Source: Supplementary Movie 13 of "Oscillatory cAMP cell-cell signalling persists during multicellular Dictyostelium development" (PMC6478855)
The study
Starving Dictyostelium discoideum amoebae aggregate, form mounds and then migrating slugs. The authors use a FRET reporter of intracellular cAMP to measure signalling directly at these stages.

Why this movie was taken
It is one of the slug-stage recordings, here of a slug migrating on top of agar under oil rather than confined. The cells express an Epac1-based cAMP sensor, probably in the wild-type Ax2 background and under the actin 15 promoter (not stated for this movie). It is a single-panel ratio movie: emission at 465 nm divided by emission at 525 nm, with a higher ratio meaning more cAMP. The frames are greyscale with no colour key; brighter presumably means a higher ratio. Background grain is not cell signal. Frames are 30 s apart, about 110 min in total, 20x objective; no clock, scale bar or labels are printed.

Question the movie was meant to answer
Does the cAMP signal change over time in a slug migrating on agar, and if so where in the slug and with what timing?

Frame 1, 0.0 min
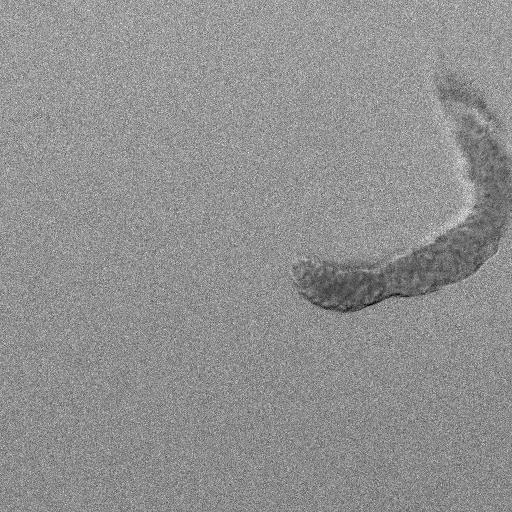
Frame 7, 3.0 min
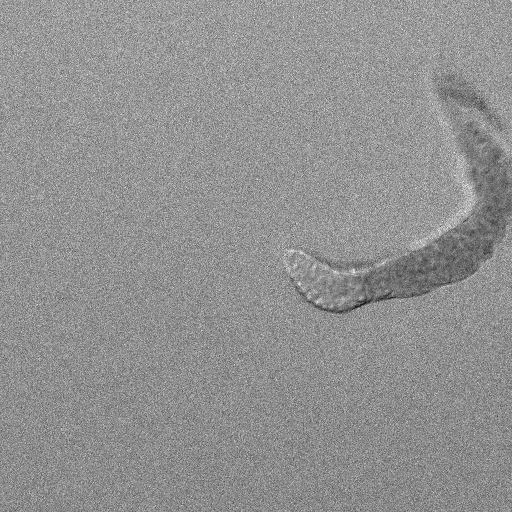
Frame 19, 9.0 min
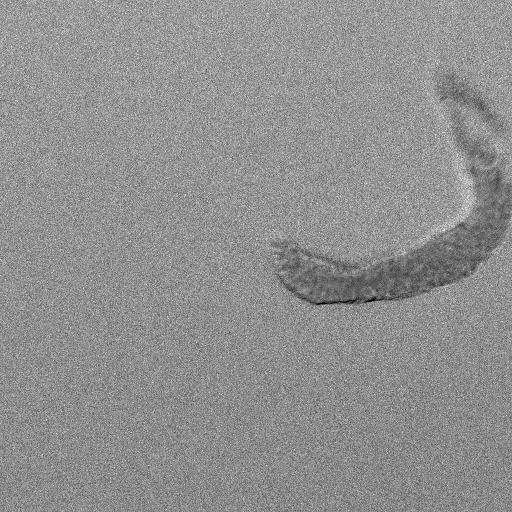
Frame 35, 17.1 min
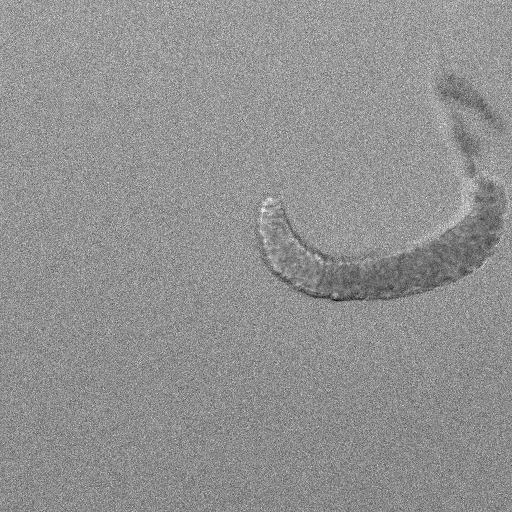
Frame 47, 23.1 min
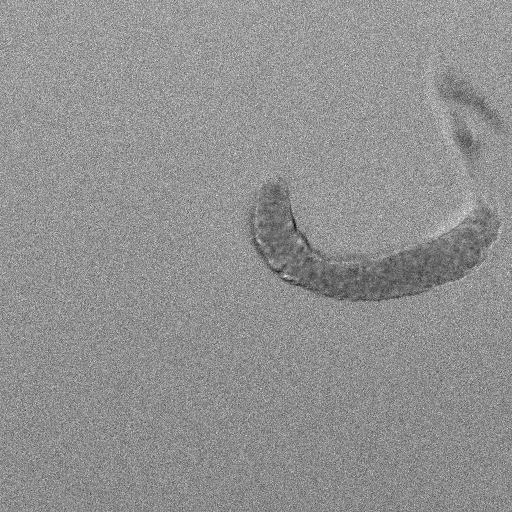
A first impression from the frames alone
Slow phases are lopsided: minutes-long rise and plateau, then collapse in about a minute. Frames: after the first rise the front climbs over several minutes (about 24.5-29 and 38-43.7 min), stays high, then drops quickly (21.6 to 23.1 min, near 36 min, near 48 min). Known: aggregation cAMP pulses are short, so high phases of about 7-11 min are unusual. Inference: this resembles a relaxation oscillator with slow accumulation and a switch-like shutdown, perhaps delayed adaptation or a burst of phosphodiesterase activity, rather than ordinary stretched relay pulses.

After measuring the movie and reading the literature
Slug tip signal climbs slowly, drops fast
In one migrating slime-mould slug, the cAMP reporter at the front rose over about 3-8 minutes and fell over about 1-3 minutes in 4 of 4 slow cycles, a lopsided rhythm that the paper's own graph already shows.

The front of a Dictyostelium slug on agar brightens and darkens repeatedly in a cAMP reporter. Are these swings slow up and quick down? In this one slug, yes. Whether that is purely cAMP cannot be settled: the separate channels and a cAMP-insensitive sensor are missing.

I followed the front along the midline. At the tip, 4 of 4 slow cycles rose more slowly than they fell: 3.1, 8.0, 7.6 and 5.4 min up, 1.2, 3.3, 2.4 and 2.4 min down (10-90%). The middle half of the fall took 0.6-0.9 min, so 'about a minute' describes only its core. Over four anterior bands the rise was longer in 15 of 16 cases and the steepest fall exceeded the steepest rise in 15 of 16. One of 4 cycles had a flat plateau; the others were stepped or ramped. The skew exceeds phase-randomised surrogates (p 0.0005-0.006). Two smaller, faster cycles that follow are not significantly skewed.

Elsewhere, the pstA slug on agar showed 4 of 4 ramps longer than the following fall, with the warning that its strong upward trend favours this and its raw steepest falls do not exceed its rises until detrended. A confined slug was only weakly skewed; an Ax2 aggregate and a mound did not show it.

The authors invoke probe saturation for downward-peaking mound traces. Saturation may prolong the high phase, but a static response curve cannot turn a symmetric pulse into a ramp with a fast drop (inference). Shape or focus is a more serious rival: after 4 of 4 collapses the masked front is wider and the ring outside the slug is darker, and the tip end looks fuzzier around the second. The ring changes are 1-2 grey levels against 33-46 in the tissue, and the drop fills the cross-section, so I favour a real asymmetric cAMP signal at about 65%.

Two of 4 collapses ran from tip to rear; 2 were near-simultaneous. Relaxation oscillation, adaptation and phosphodiesterase bursts are untested. The idea that only the rise stretches is not supported: falls were longer in the slow cycles too.

The finding is in print as a curve. Fig. 8c plots this slug with the same rises and drops, Fig. 8f the pstA slug, and Fig. 10 gives periods near 10 min. The passages I read do not discuss the shape. The nearest other study opened found no cAMP oscillation in slugs (PMC6345914). What remains new is a measurement of an undiscussed waveform.

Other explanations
1. Shape, focus or light mixing in an uncorrected ratio, about 17% as main cause. For: masked width rises after 4 of 4 collapses (50.8-54.6, 51.6-60.0, 50.7-57.6, 48.9-52.8 px; r -0.68, though the mask depends partly on brightness); the outside ring falls after 4 of 4 (2.8-1.2, 3.1-1.9, 4.0-2.7, 3.7-1.8; r 0.68, also expected from scattered slug light); texture dips near 49 min; the tip end looks fuzzier in frames 46-50. Against: ring change is 1-2 grey levels against 33-46 in the tissue; mean texture changes little (10.9-10.5, 9.9-10.2, 12.1-10.9, 10.7-9.4); the drop fills the cross-section.
2. Sensor saturation, the authors' explanation for downward-peaking traces at mound stages, about 13% as main cause; plausible contributor to the long high phase. Against: static saturation keeps time symmetry; peaks vary (about 7, 9, 17, 18).
3. Drift, bleaching, repeated frames, tracking: under 5%.
4. An ordinary relay pulse stretched in time is not excluded: rise/fall ratio is 2.3-3.2 in slow cycles and 2.8 and 1.6 in the two fast ones.

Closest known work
Nearest: PMC6478855, the source (opened): same slug, same trace in Fig. 8c. Left as new: only the rise and fall times and the name for the shape.
PMC6345914 (opened by keyword passages): Flamindo2; periods 5.6, 2.5, 4.7 min at earlier stages and no detectable cAMP oscillation in slugs; no slug waveform, and conflicts with oscillation here.
PMC12824319 (opened by keyword passages): asymmetric cAMP rise and decay across single giant cells; different scale.
PMC10865387 (opened): no passage matched relaxation, decay, shape or slug.
PMC11988041, PMC4938087: search listings only, not opened.

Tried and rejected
Background drift and repeated frames: rejected. Tracking: 3 of 3 fixed patches also drop. Focus or shape: not fully rejected; see rivals. My earlier statement that the outline stays sharp is withdrawn. Tip speed against ratio: best r 0.56 at a 2-min shift, few cycles, rough tip estimate, not claimed. Skew in the fast cycles: not significant. Movie 14: skew p 0.0225 raw, 0.015 detrended; but its raw steepest-fall to steepest-rise percentile ratio is 0.88, against the claim, becoming 1.72 after detrending. Movies 3, 5 and 11: summed colour values, not a calibrated ratio. Rises do not show a consistent travel direction. Literature searches see titles and abstracts only.

